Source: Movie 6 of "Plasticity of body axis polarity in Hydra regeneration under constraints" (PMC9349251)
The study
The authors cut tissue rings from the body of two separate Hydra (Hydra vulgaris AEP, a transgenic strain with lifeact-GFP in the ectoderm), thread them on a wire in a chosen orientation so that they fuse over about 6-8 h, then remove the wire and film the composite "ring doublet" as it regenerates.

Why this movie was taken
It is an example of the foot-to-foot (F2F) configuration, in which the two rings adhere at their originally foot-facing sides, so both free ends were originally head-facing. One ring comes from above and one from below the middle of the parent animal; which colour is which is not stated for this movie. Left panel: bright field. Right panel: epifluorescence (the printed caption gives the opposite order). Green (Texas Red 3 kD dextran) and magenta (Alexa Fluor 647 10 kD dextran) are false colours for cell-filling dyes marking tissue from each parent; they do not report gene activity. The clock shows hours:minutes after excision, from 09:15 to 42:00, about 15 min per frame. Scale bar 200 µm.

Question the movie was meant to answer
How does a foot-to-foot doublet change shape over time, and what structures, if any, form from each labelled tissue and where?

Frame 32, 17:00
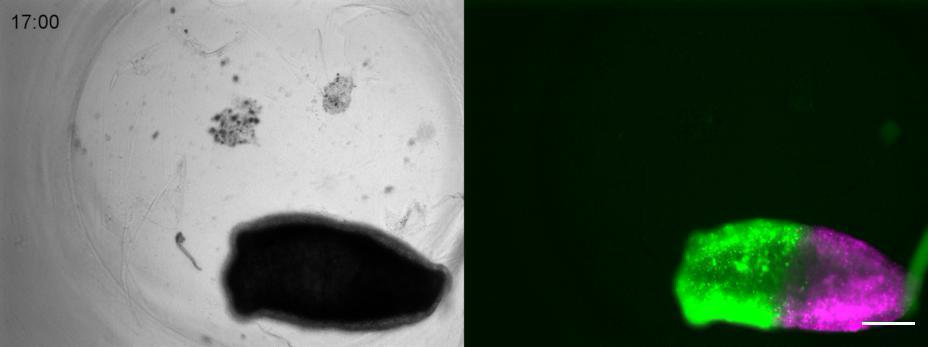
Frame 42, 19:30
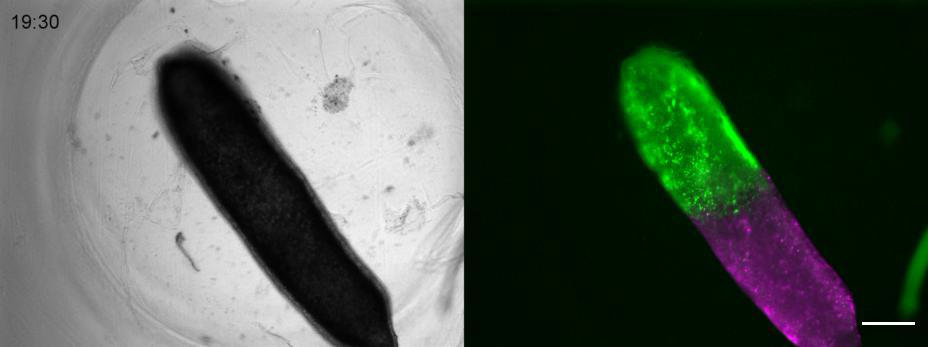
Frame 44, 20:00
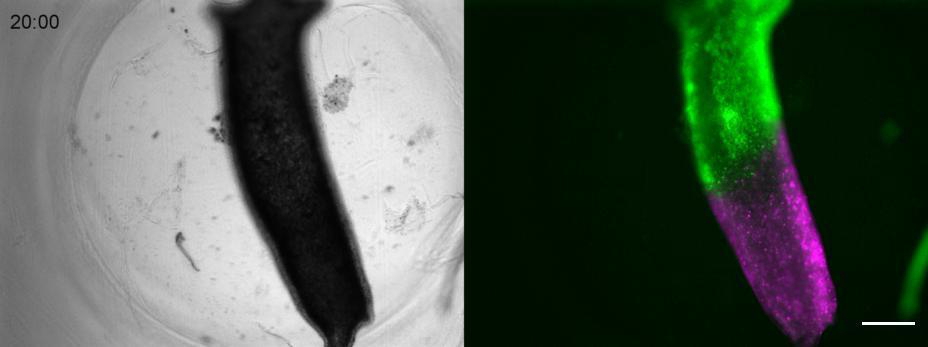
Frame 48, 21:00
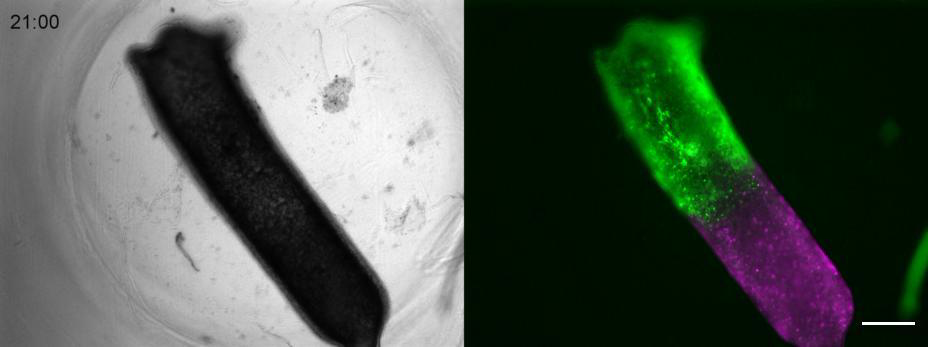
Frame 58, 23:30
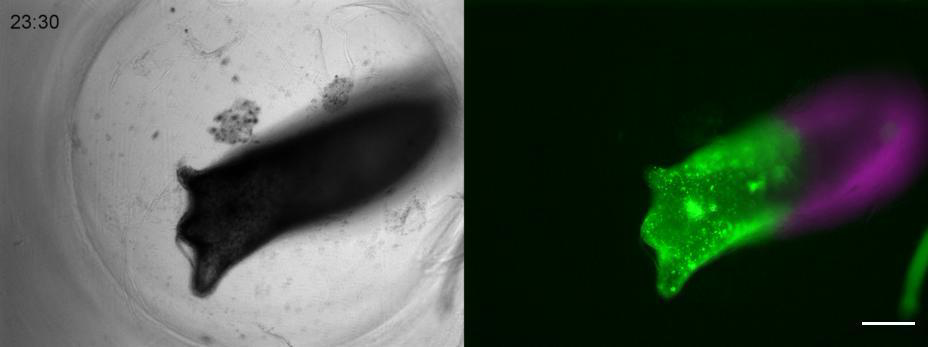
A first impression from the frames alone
The second head may start about as early as the first but stay at one visible tentacle for over ten hours. The Alexa 647 end already narrows to a small tip at 17:00, has a narrow extension at 18:30 and an abrupt stalk at 20:00. This is the same period in which the Texas Red end shows corners and then buds. A second Alexa 647 projection is seen only around 33:15-33:30. The summary describes a delayed second head, but the frames also allow near-simultaneous onset with arrested tentacle number. That would point to weak or spatially restricted activation, or inhibition of later tentacles, rather than late organizer formation.

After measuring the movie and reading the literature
Two Hydra heads start within hours of each other
In one Hydra built from two rings joined foot to foot, both ends start growing tentacles within a few hours of each other; one end then shows a single tentacle for about twelve hours, but a second one could have been hidden, because it came into view only when the animal rolled.

The test that would decide this, a second viewing angle between 21:15 and 33:00, is missing, and the data are one animal.

A foot-to-foot doublet has two free ends that both once faced a head. Usually one head forms; in 12 of 51 cases two do. The first reader asked whether the Alexa 647 head is really late, or starts on time and then stalls at one tentacle.

The start is nearly shared, but not as early as claimed. At 17:00 the Alexa 647 end narrows over a bright fibre, and it is blunt again at 17:45. A future foot in another movie narrows as early. A discrete projection beside a shoulder is seen at 19:00-19:15 and is well over threshold at 21:30. The Texas Red end has corners from 16:30-17:00 and measurable buds from 20:30-22:15. The Alexa 647 tip sits opposite the bright dye stripe in 41 of 45 scorable frames, but in only 9 of 12 at 20:00-23:15, when the frame edge usually cuts it; one persistent structure is likely, not proven. From 24:00 to 31:45 its tentacle is the longest in 18 of 23 frames with both ends detected, which speaks against a late second head, if tentacles are the measure.

The long one-tentacle stage is less secure. One silhouette is visible until 33:00. At 33:15 a second tentacle is there, already 31-39 um long, and in that same step the dye stripe vanishes from its side: the animal rolled. From 21:15 to 33:00 nearly one face was toward the camera, so a small tentacle in front or behind would go unseen. Movie 4 gives a warning case: one visible spike, then two grown tentacles after a change of view. Extrapolating the second tentacle's growth back gives 31-32 h, about 10 h after the first, if growth was steady. In 0 of 4 single heads was the lag above about 4 h. A real lag is the better guess.

The paper reports the outcome and shows two Alexa 647 projections at 38 h in Fig. 3E; the passages read give no timing or tentacle counts. Only those are new here. That a weaker head makes fewer tentacles would extend the paper's position-dependent inhibition, but the cause is untested: there is no reporter, the U and L colours are not given, and tentacle and organizer formation are separable in Hydra (PMC11565402). Modest interest.

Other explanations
1. Viewing-angle effect: the second tentacle existed well before 33:15, facing or behind the column. FOR: 31-39 um long in its first visible frame, which is a roll; Movie 4 shows the same trap. AGAINST: linear extrapolation allows only about 1-2 h of hiding, though slow early growth would allow more. About 35% as explanation of most of the '>10 h'; about 90% for the abrupt appearance at 33:15.
2. Early tips are transient constrictions or fibre contact. FOR: blunt at 17:45; fibre overlap 17:00-18:30. AGAINST from 19:00: discrete projection beside a shoulder. About 60% for 17:00, 15% for 19:00 onward.
3. The stalk is a foot or peduncle. AGAINST: it becomes a long beaded tentacle. Under 3%.
4. Ordinary unequal tentacle emergence, unrelated to the other head. FOR: 3 of 4 single heads start with one visible projection. AGAINST: their lag is about 0-4 h; but 4 heads is few. About 30%, overlapping with the best explanation.
5. A truly late second head. FOR: corners come about 2 h later than on the Texas Red end, and fewer tentacles. AGAINST: its tentacle is longest in 18 of 23 frames from 24:00 to 31:45. About 7%.

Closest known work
Nearest opened: PMC9349251 (the source paper). Same: this animal, two heads in 12/51, position-dependent suppression of the second head. Left as new: only the relative timing and tentacle counts of the two heads in one animal. PMC11565402 (opened by keyword only; otherwise abstract): hypostome/organizer and tentacle development are separable by Notch or beta-catenin inhibition, so tentacle emergence need not date the organizer; differs in being drug-treated single heads. PMC11740953 and PMC8872179 (search abstracts only, not opened): two-headed Hydra after compression, and folded strips with opposed polarities; neither abstract gives tentacle timing at two ends. Seven searches found no such report, but they cover open titles and abstracts only; the classical grafting literature was not reachable.

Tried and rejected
Tip dimness as identity marker: the edge was already dim (0.39-0.46 of body) before any tip existed. End width alone: future feet narrow too (Movie 3). Dating the second tentacle from its first visible frame: that frame is a roll. Dye-side score as proof of continuity: 9/12 at 20:00-23:15 and nearly all of those clipped. U or L from colour: not supported. Automatic detection finds clear tentacles at both ends but misses clipped or end-on ones, so blanks were not counted as absence.

